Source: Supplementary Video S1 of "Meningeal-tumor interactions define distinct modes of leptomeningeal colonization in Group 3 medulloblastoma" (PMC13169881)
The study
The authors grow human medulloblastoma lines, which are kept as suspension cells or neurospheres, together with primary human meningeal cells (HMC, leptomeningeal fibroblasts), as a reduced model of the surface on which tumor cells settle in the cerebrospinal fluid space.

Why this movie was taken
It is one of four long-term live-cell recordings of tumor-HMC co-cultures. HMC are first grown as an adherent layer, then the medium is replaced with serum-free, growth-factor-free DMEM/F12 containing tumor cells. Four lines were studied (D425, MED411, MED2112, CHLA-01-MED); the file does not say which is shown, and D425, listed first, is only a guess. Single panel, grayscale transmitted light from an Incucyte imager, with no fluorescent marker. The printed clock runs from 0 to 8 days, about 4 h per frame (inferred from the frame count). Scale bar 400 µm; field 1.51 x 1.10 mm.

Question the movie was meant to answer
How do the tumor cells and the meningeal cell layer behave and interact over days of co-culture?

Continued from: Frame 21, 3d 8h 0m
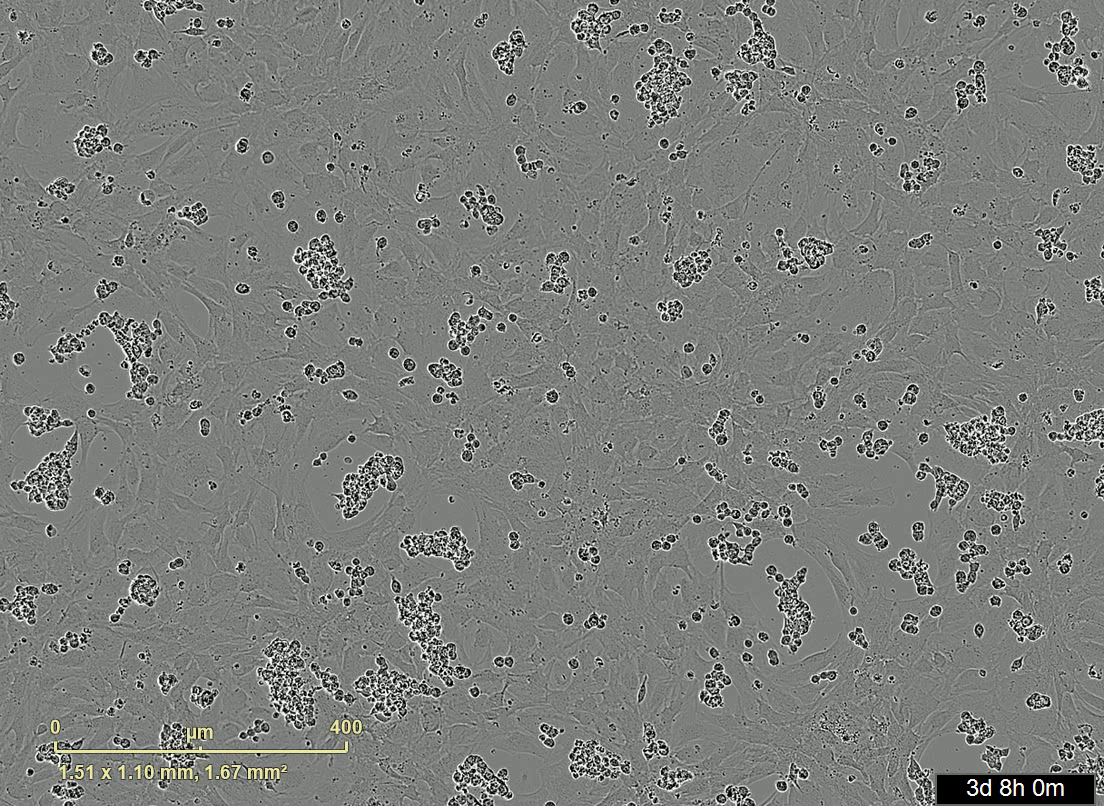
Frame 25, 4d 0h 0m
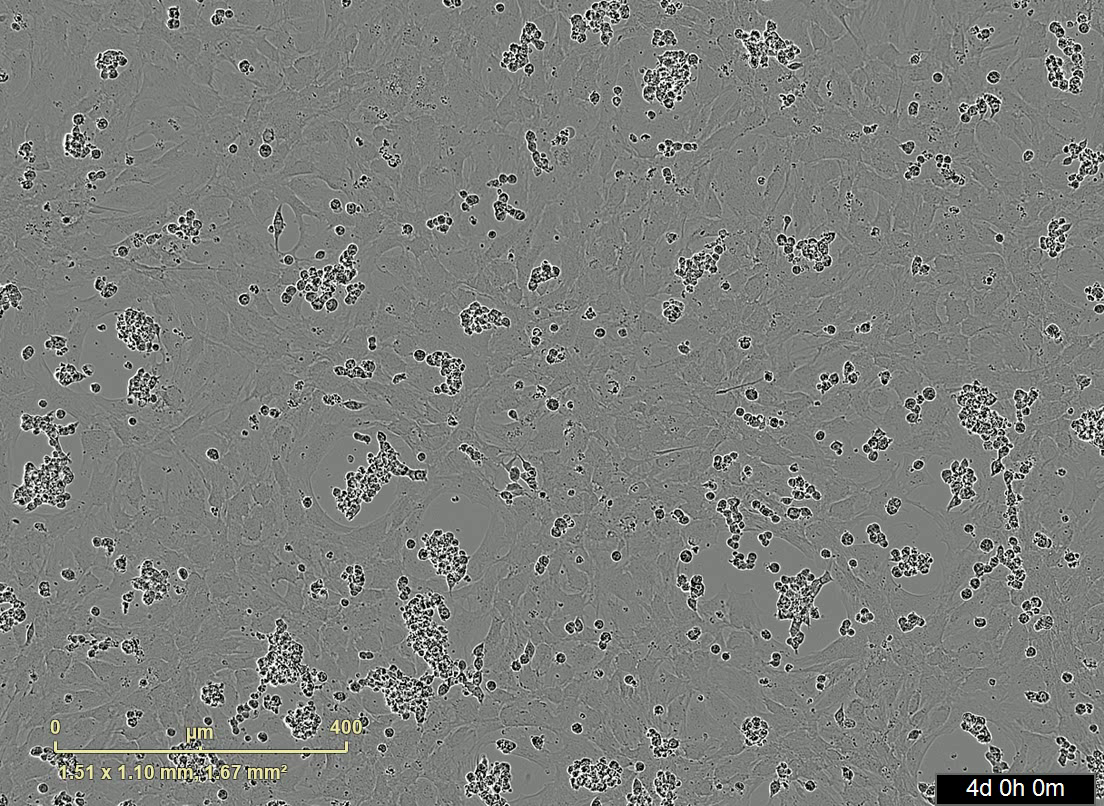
The medulloblastoma colonies are trading members between fusion and fission, so the lower-left network proves transient, which revises my last note. There, the upper column and the middle colony merge into one continuous mass by 3d 20h, while the third colony holds together until 3d 16h, then sheds a compact, rounded group. The colony above the left gap similarly divides into two clumps in the last 4 h. Cell-cell adhesion probably keeps each unit intact while opposing edge traction breaks the weaker necks.

Traction is conspicuous elsewhere. In the central-left gap, a smooth colony grows a branched end with tapered cells, mostly after 3d 20h, and the colony in the right-hand gap develops pointed corners on bare substrate. To its right, smaller groups line up with a large colony into a long chain, clear by 4d 0h. Whether they follow HMC or matrix tracks is unknown.

The HMC stay broadly spread without consistent clearing around colonies; the larger gaps persist, and net tumor growth is still not evident.

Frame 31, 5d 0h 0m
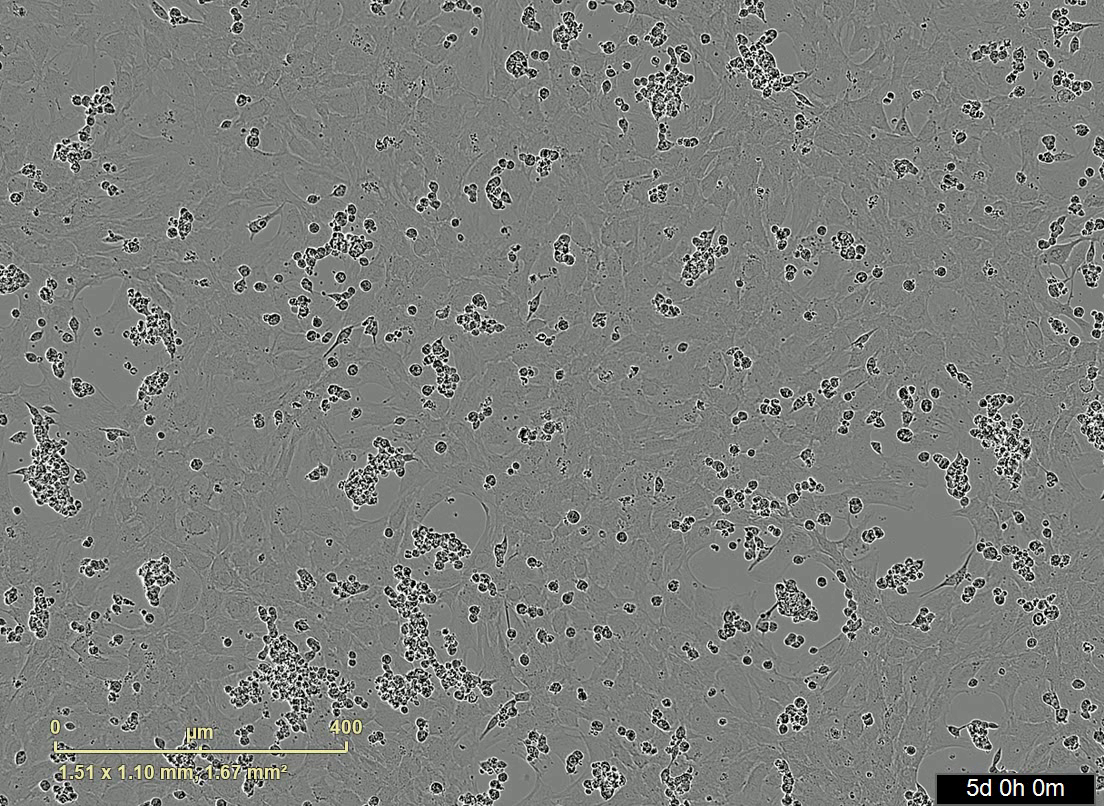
The medulloblastoma population is shifting from compact colonies toward looser clusters and scattered cells, probably because cell-cell adhesion is weakening relative to edge traction. The rounded colony above the left gap begins to open by 4d 8h, then breaks into small groups and singles, and the long chain beside the right-hand gap is broken up by 4d 12h. At lower left, cohesion still acts: the shed group rejoins its parent between 4d 8h and 4d 16h, reversing that fission, but the product is broad and loosely packed. More separate cells are visible, yet dispersal alone could explain this, so division remains unproven.

Dark spindle cells with long tapered processes also appear, mostly late, near tumor groups and at gap rims. They could be spread, migrating tumor cells or retracted HMC.

The meningeal sheet stays mostly flat, but bare substrate looks wider at the right-hand gap and the small lower-right gap. HMC there are probably retracting under their own tension. Tumor cells may contribute, but the sheet persists beside many colonies elsewhere.

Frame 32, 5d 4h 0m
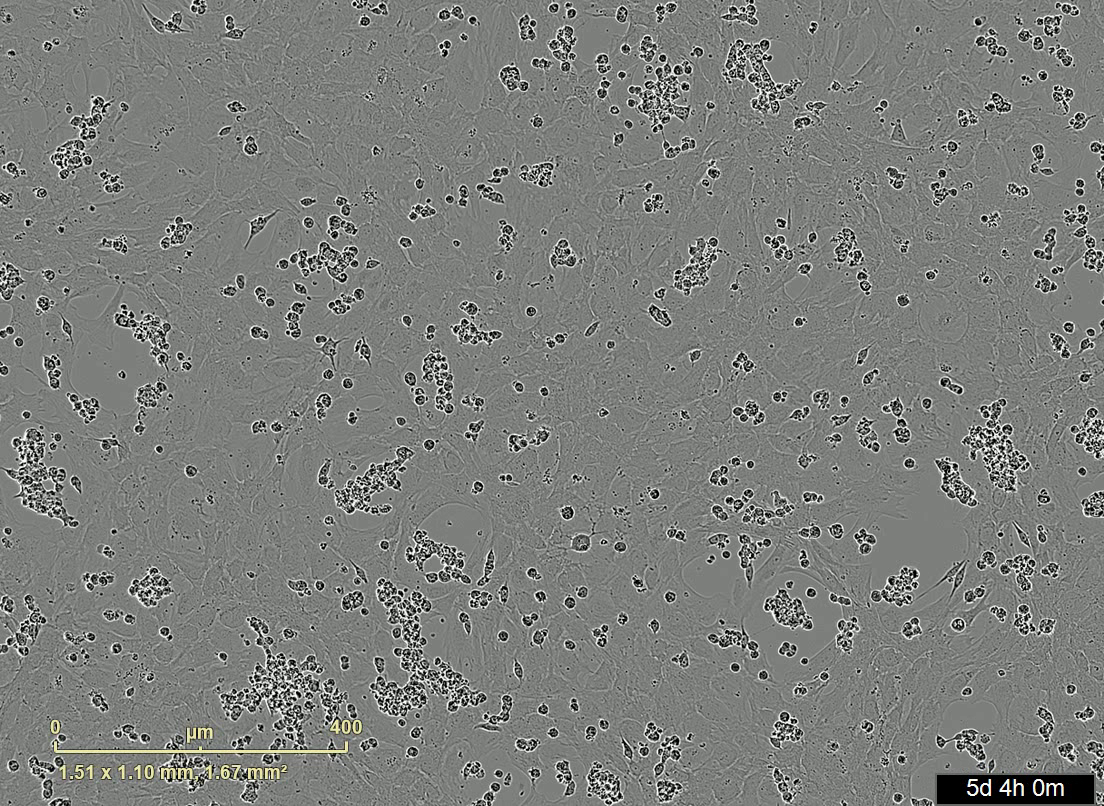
The medulloblastoma colonies keep changing shape through local grip and release, but dispersal does not clearly advance over these 4 h. The colony at the lower rim of the left gap loses its long tapered tip, becomes blunt at that end, and opens a small hole within its packed cells. Edge adhesions there have probably let go while pulling continued elsewhere. The lobed colony between the left and central-left gaps stretches into an oblique file, whereas an elongated colony below it rounds into a broad cluster, so cohesion and traction still prevail in different places. I therefore overstated a population-wide loosening in my last note.

Dark tapered cells are also plastic: near a tumor group above the left colonies, a long spindle is replaced by a cell with several processes. Its small body favours a spread tumor cell, but a retracted HMC remains possible.

The HMC sheet stays broadly flat, and the larger gaps persist without clear further widening. Net tumor growth is not evident.

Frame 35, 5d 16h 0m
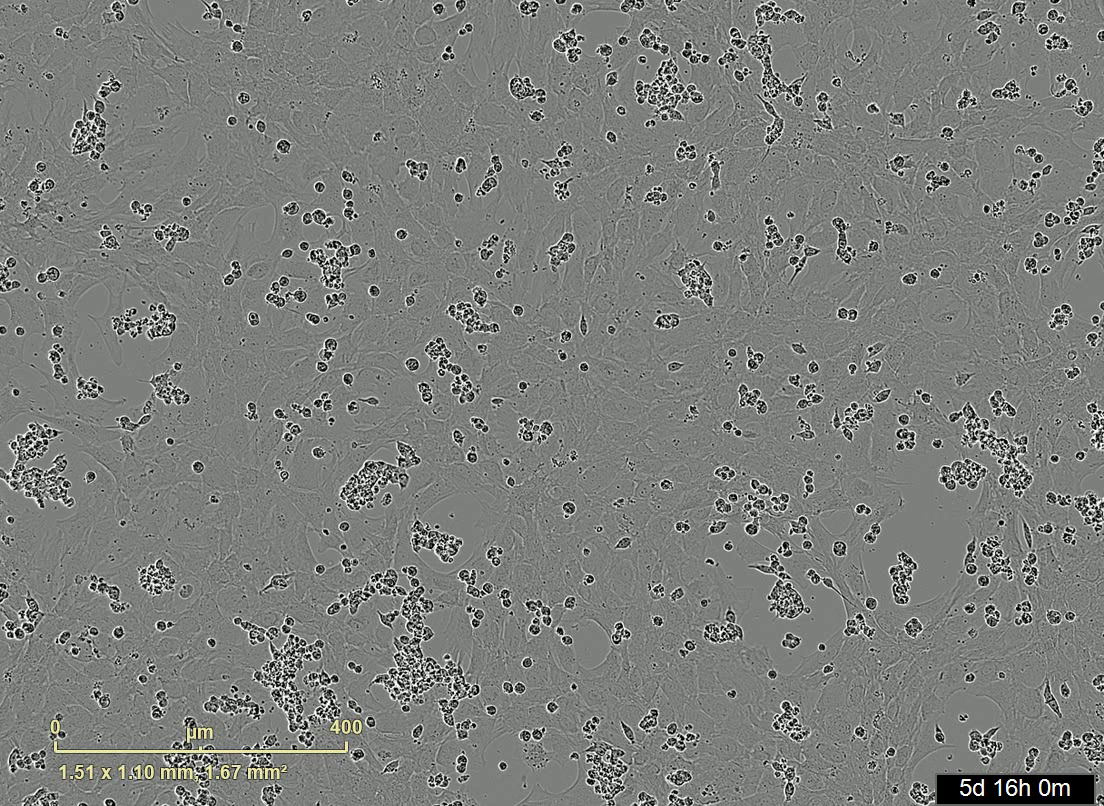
The meningeal layer is losing ground locally, while the medulloblastoma colonies keep exchanging cells. Around the colony left of the right-hand gap, HMC separating it from a smaller opening give way. Dark, elongated cells stand out there at 5d 12h, and by 5d 16h bare substrate is more continuous, with thin taut strands on its right side. Actomyosin tension probably outlasted adhesion. A new round opening also appears below the centre without a large colony in it, so tumor pulling is not required. Most of the sheet remains flat.

At lower left, the broad colony sheds a cohesive group by 5d 12h, while a file reconnects at its top and neighbouring clumps join the adjacent column. The central-left-gap colony closes its hole and shortens, consistent with cohesion regaining control; the colony in the right-hand gap stretches instead.

Two tapered cells above the left colonies give way to a round pair by 5d 16h. This favours reversibly spread tumor cells over HMC, although identities cannot be followed securely. Net growth remains unproven.

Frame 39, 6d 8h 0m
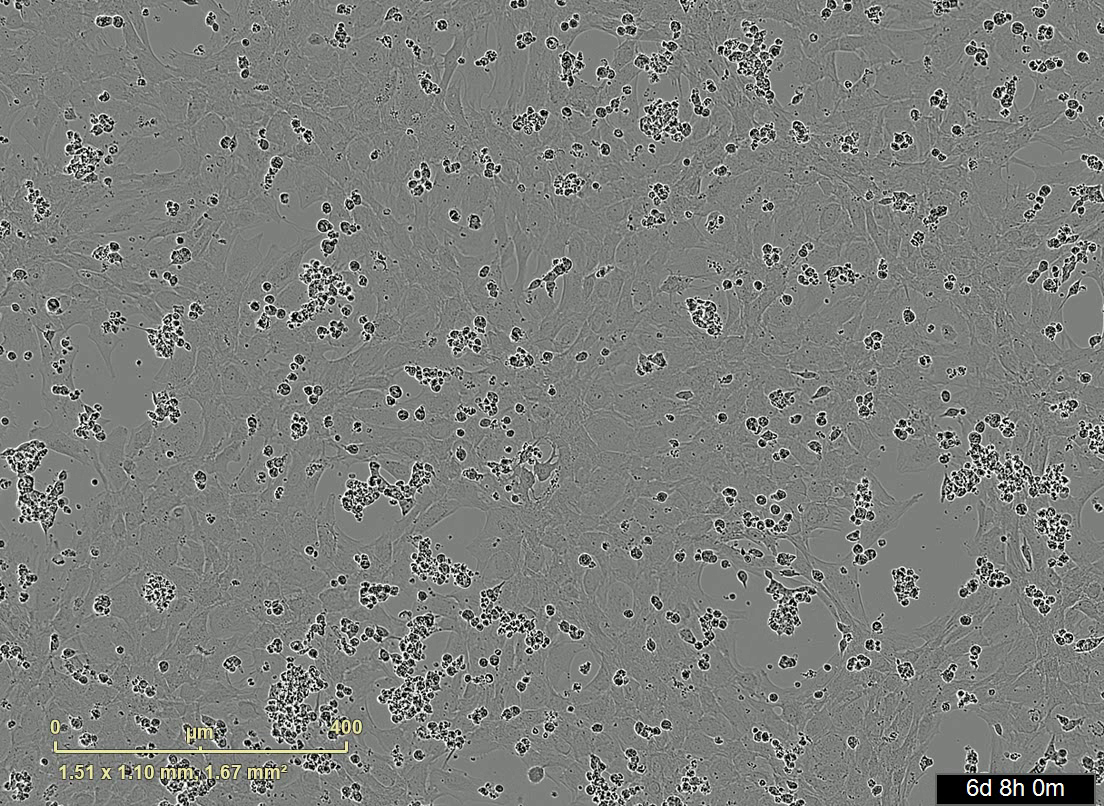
The medulloblastoma colonies are alternating between spreading and re-gathering, with traction clearest in the central-left gap. There, a tapered cell extends from the colony by 5d 20h; by 6d 4h the colony's arm has drawn out into thin, angular cells, and by 6d 8h these bridge two packed lobes. Integrin grip probably stretches the bridge while cell-cell adhesion holds each lobe together. Cohesion dominates elsewhere: the colony in the right-hand gap, still stretched at 6d 0h, shortens by 6d 4h, and the branched group above the left gap packs into a larger cluster by 6d 8h. At lower left, the broad colony stays dense while the adjacent column loosens. A rosette-like clump farther left barely changes, so remodelling is not universal.

HMC remain mostly flat, but bare substrate looks wider around the central-left colony. Local HMC retraction could explain this, and tumor traction may contribute. Net growth remains unproven.

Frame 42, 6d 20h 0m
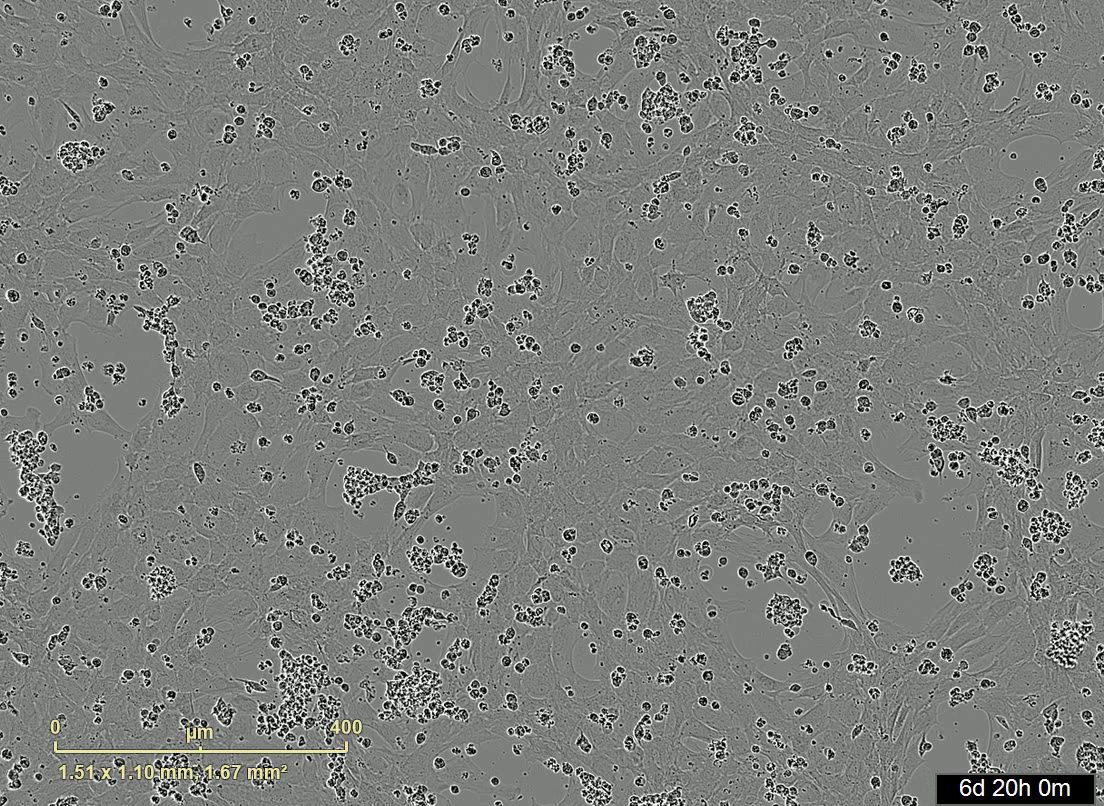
The medulloblastoma colonies are separating into two mechanical states: stretched bridges that hold, and poorly gripped groups that round up. In the central-left gap, the bridge between lobes persists for all 12 h and straightens, so its end anchorage is more durable than the transient arms seen earlier. Along the left gap's rim, a colony draws out a file toward the clump below, mainly after 6d 16h. By contrast, the colony left of the right-hand gap withdraws its angular arms within 4 h and stays round, and the lower-left column divides by 6d 16h, its lower part packing tightly while its upper part spreads sideways.

Right of that gap, the large colony breaks up, and a dense round cluster appears below it between 6d 16h and 6d 20h. Probably it drifted in and settled, since growth would be too slow.

Individual HMC still recover: the dark branched cells near the centre are gone by 6d 12h, while others appear elsewhere. The sheet as a whole nevertheless gives ground. Bare substrate rises from roughly 2% to 3% of the field, mostly because the left gap widens and an opening forms beside the tumor group above it. Local HMC tension probably outpaces adhesion there. Net growth remains unproven.

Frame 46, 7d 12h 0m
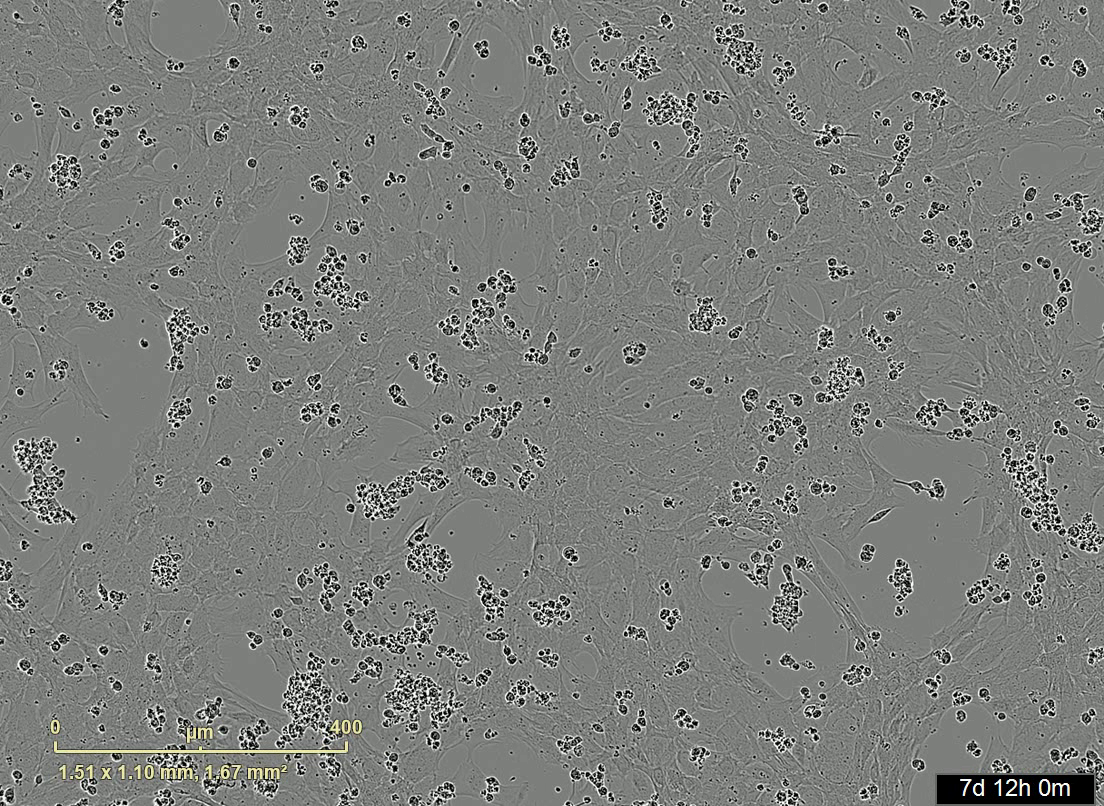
The meningeal layer is retracting faster. Bare substrate rises from about 3% to 5% of the field in these 16 h, and more than half of the gain is in the existing left and right-hand gaps; the left one nearly doubles, to about 0.02 mm². Smaller openings join in. Beside the lower-left column, one at 7d 4h widens through 7d 12h, its HMC rim drawn into concave edges and taut strands reaching the colony. Another appears above the central-left colony and widens after 7d 4h. Actomyosin tension probably outpaces adhesion, perhaps as matrix grip weakens without serum. Tumor traction may help at the lower-left opening, but the one above the central-left colony has no large colony inside it. Most of the sheet remains spread.

Medulloblastoma cohesion regains ground: the central-left bridge thickens, then gathers into a rounded mass with a short file by 7d 12h, so I overstated its durability; the colony just below also rounds up. The lower-left arm fuses broadly with its neighbour by 7d 4h, then withdraws. Right of the right-hand gap, groups assemble into a long file.

The newly arrived round cluster there is gone by 7d 0h, supporting loose settling, while another dense cluster appears above that gap and stays. It could be the same one resettled. Net growth remains unproven.

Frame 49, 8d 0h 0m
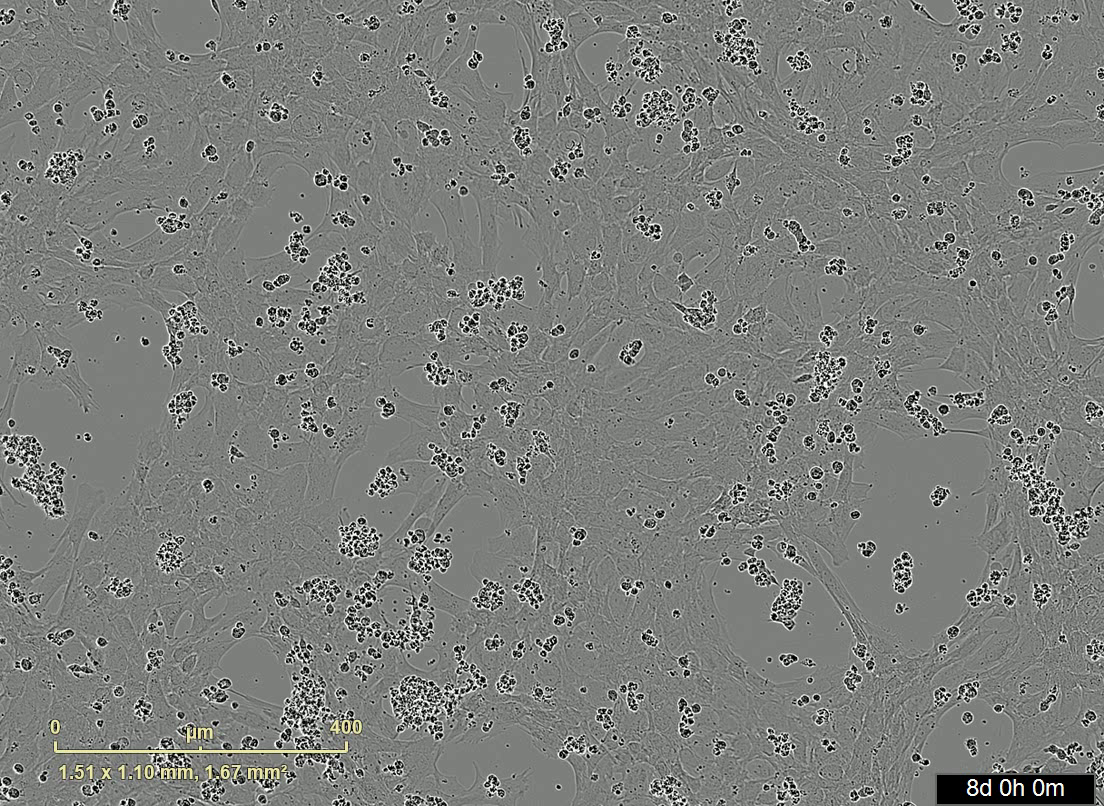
The medulloblastoma colonies are still settling the contest between cohesion and traction colony by colony. The mass above the central-left gap loses its file within 4 h and becomes a round colony and a smaller clump. Both then persist, so I called regained cohesion too early. At lower left, the packed column stretches upward into a narrow body along an opening's rim by 7d 16h. Its large neighbour grows a side chain by 7d 20h, and an arc of cells closes toward a ring. Differential grip on HMC or matrix probably guides these shapes.

Tapered cells in the right-hand gap disappear by 7d 16h, leaving round cells, consistent with reversible tumor-cell spreading. A round colony above that gap turns angular and pointed only by 8d.

HMC retraction continues patchily. The right-hand gap widens by about a third, to roughly 0.03 mm², as its upper-left rim withdraws, and the left gap by about a fifth. The opening above the central-left colony widens through the first 8 h and then holds, whereas the lower-left one hardly enlarges. After eight days most of the sheet survives with tumor colonies on it; net growth over this interval is not evident.

